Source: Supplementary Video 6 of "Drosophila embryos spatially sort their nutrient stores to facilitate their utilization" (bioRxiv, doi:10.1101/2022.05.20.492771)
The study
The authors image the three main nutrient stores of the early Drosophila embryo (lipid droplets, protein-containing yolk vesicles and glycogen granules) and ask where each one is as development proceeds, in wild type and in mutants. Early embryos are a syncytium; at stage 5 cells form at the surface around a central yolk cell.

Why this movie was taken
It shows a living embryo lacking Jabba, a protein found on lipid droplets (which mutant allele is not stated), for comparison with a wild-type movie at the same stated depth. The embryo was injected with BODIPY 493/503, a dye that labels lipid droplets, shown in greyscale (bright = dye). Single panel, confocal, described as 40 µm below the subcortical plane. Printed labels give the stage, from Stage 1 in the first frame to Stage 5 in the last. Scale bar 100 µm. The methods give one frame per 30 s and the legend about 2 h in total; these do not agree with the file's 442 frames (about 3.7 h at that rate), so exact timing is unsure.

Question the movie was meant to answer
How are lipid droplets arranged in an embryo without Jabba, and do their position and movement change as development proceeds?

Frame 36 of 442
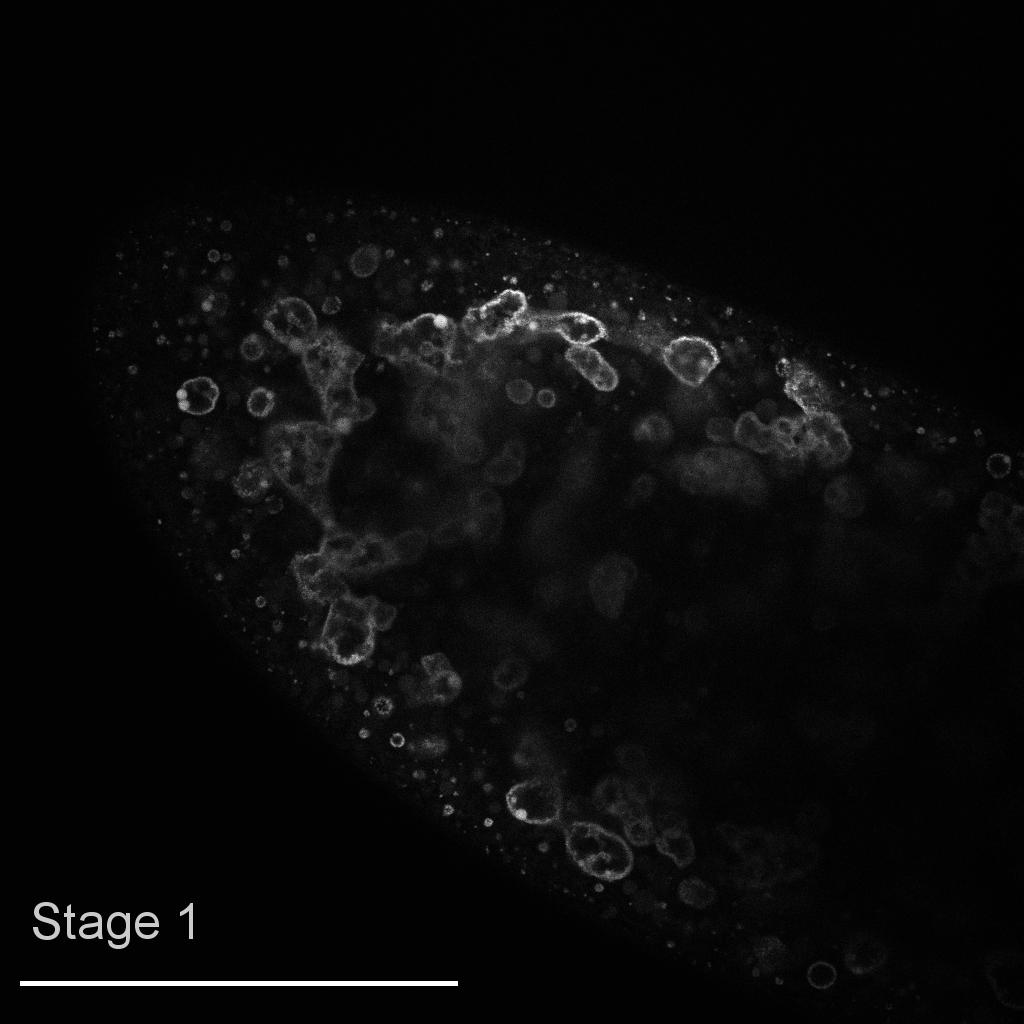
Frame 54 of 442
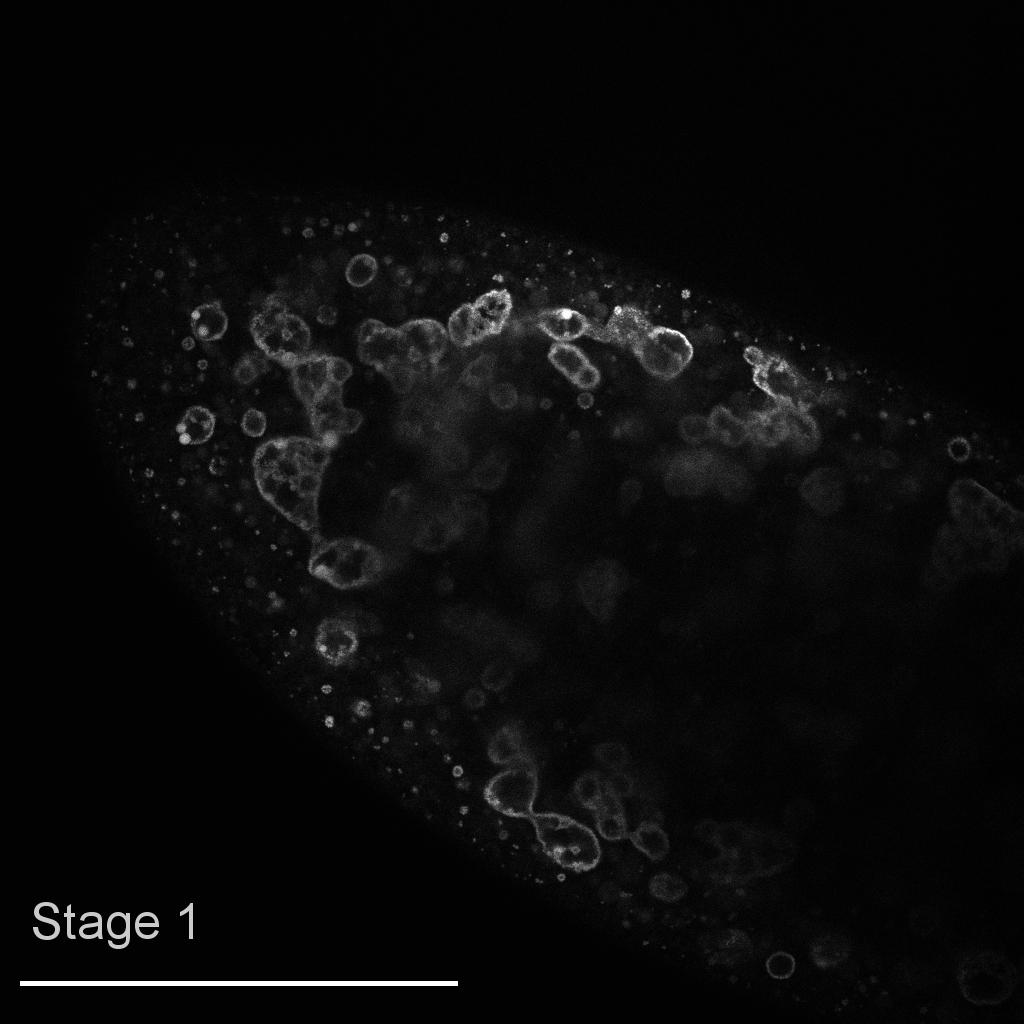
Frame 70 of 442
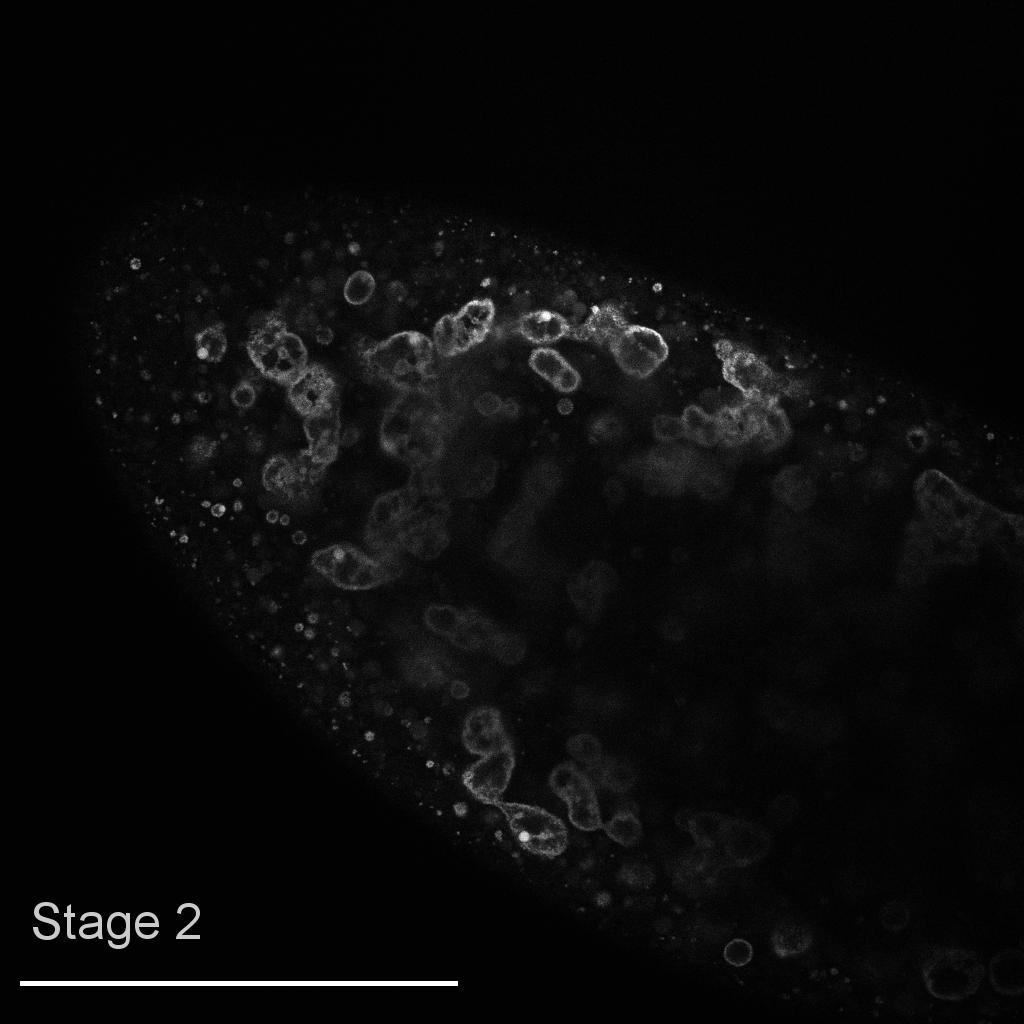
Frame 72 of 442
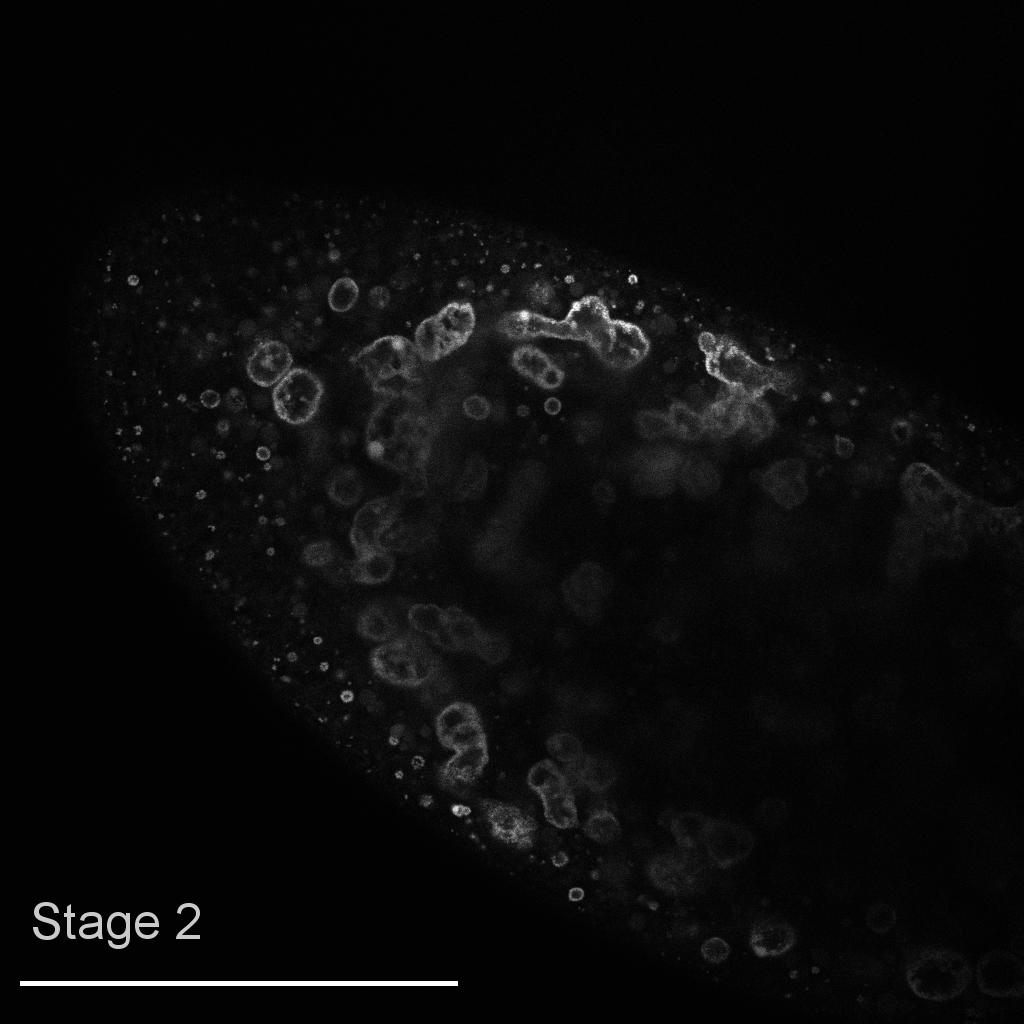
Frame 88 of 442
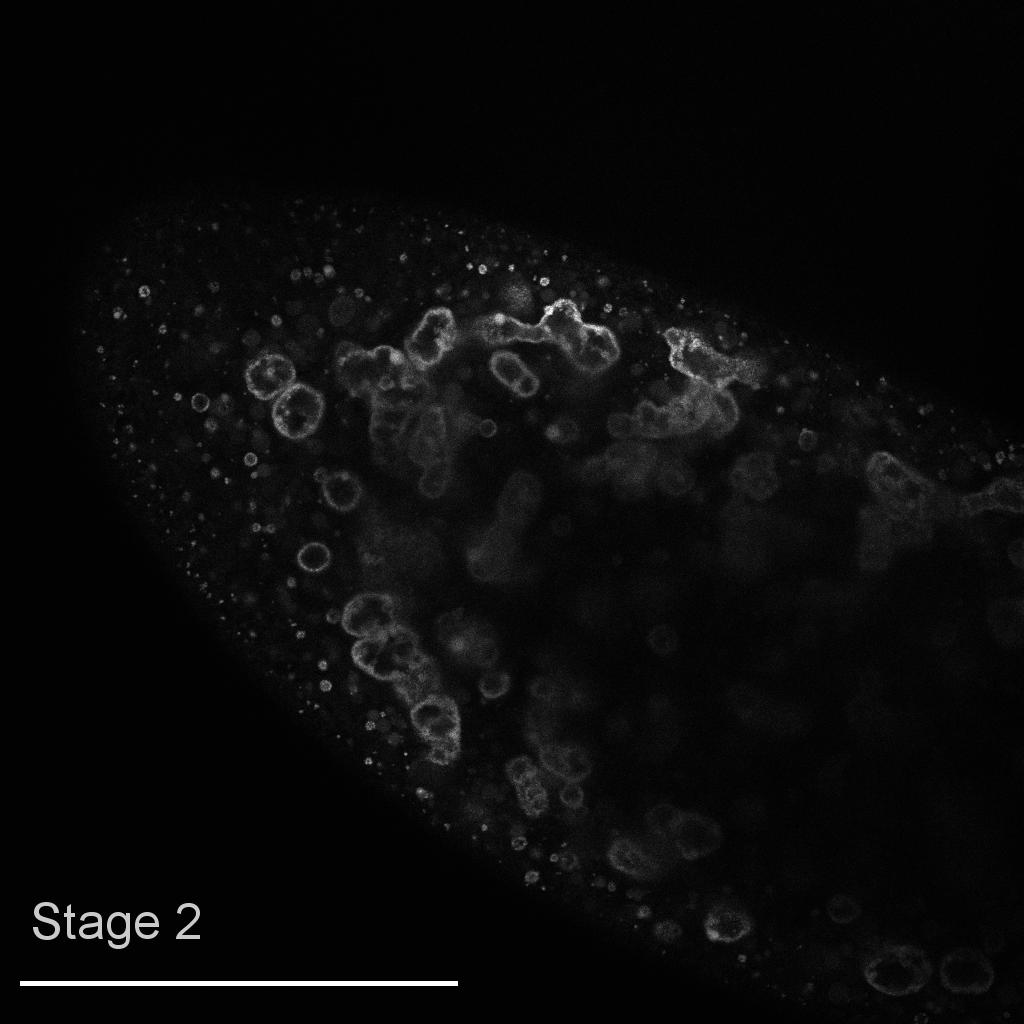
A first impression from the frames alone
The interior makes repeated, reversible vertical excursions between the in-plane pulses, well before the stage 4 yolk heaves. Seen: the same bodies return to the same alternative cross-section. A dome standing over a neck, with the two-cored body faded, appears at frame 76 and very similarly at 101, whereas frames 72 and 88-92 show a flatter profile with the two-cored body sharp. The notes record a comparable jump at frame 43 with recovery over about eight frames. Frames 43, 76 and 101 all fall after a poleward burst (peaks near 37, 71 and 90). The notes treated these individually as section changes. Inference: they may be one rhythmic out-of-plane stroke, linked to the poleward pulses and a forerunner of the later yolk heave. A repeated focus error is the main alternative.

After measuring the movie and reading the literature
Large fat-coated bodies leave focus and partly return
In one fly embryo lacking Jabba, a few large lipid-coated bodies leave the imaging plane as a poleward surge ends and partly retrace their path before the next surge; of the three events first reported only this one holds up, since another is a microscope focus jump and the third is not a return to the same view.

What could not be tested comes first: there is no z-stack, no myosin or nuclear marker and no second Jabba embryo at this depth, and the stage 4 heaves were not analysed. Vertical motion is therefore inferred from changes of section, and its cause is untested.

Of the three events the first reader joined into one stroke, one holds. In this embryo cytoplasm surges toward the pole at about frames 18, 36, 53, 71, 90 and 109, with a slow reversed flow between surges. Frame 43 is a focus step: in one frame the egg outline widens on every side, and it stays wide until an opposite step at 92/93 in the pole and lower flank. At frame 101 a dome over a neck does appear, but the frame 76 view is not restored (match 0.57-0.58, against 0.53 at frame 94) and the two-cored body has not faded.

The event at 71-88 is real section change with return. The two-cored body blurs as the burst fades and is sharp again at 88. Near the pole two touching rings run forward, back and forward again through the same sections. These are three bodies. The outline moves less than 2 px and does not reverse, so a focus error is unlikely.

The return is partial and local. From frame 70, 30 of 119 patches return, against 6-16% for off-phase references free of focus steps; the median patch barely recovers. The burst at 53 gives a weaker case (33 of 117) and the burst at 19 none (15 of 119). Bursts 36 and 89 are spoiled by focus steps. A stricter triplet test found few returns around 71-88 and none at 55-69. The two patch tests also disagree about whether the outermost zone returns. A regular stroke in every cycle is thus not shown.

The simplest reading is that the known pulsed flow is three-dimensional and partly reverses. Convergence before the burst at 90 and divergence after that at 71, near the dome, fit this; the left region fits only half of it. Cortical contraction and relaxation as the driver is inference. No separate stroke is needed.

The source paper describes the pulsed circulation and its descent, not the return or focus steps. The nearest paper opened, PMC10645513, models this flow and neglects the intervals between peaks. Three other movies show no return but cannot fairly test it. Section changes across frames 42/43 and 92/93 should not be read as biology.

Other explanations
(1) Repeated focus error. Right for frame 43 and 92/93. For 71-88 about 7%: real focus steps move the outline 1.5-6.7 px in one frame, this moves it under 2 px, gradually, with no reversal. Caveat: the lower flank drifts +3.8 px between 103 and 110 without a clear step, so the outline is not a perfect reference.
(2) Rolling or deformation in plane rather than vertical translation. No z-stack excludes it; about 12% as main cause.
(3) A separate rhythmic vertical stroke that foreshadows the stage 4 heaves. No timing independent of the flow was found, only 1 of 3 events holds, and the stage 4 link was not tested; about 4%.
(4) Chance or residual in-plane mismatch. Explains part of the patch counts (6-16% background) but not well the forward-back-forward sequence in a check.

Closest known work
Nearest opened: PMC10645513, a model of cortex-driven flow in the fly embryo using data from Deneke et al. 2019. Same: contraction peaks paced by the cell cycle drive a bulk 3D circulation. Differs: wild-type modelling; it neglects the intervals between peaks and follows no bodies through a focal plane. Left as new: the partial return of a few bodies through one plane, in one cycle clearly.
PMC10449164 (passages read): actomyosin cortical contractions circulate contents in stages 1-3; no reversal or depth motion in those passages.
PMC9259616 (search opening only): pulsed flows coupled to synchronous divisions move early Drosophila nuclei.
From memory, not read, leads only: Deneke et al. 2019 and von Dassow & Schubiger 1994, on contraction followed by relaxation in each cycle.

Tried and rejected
Raw similarity matrices: confounded by in-plane motion. Triplet test: mostly negative, so return of the whole interior was rejected; it uses larger patches and starts after the burst, which may lower its counts. Patch scores above 1 from flat patches were excluded in checks. Tracking of the two-cored body before about frame 20 is unreliable. Sign of vertical motion could not be fixed. Stage 4 heaves not analysed.

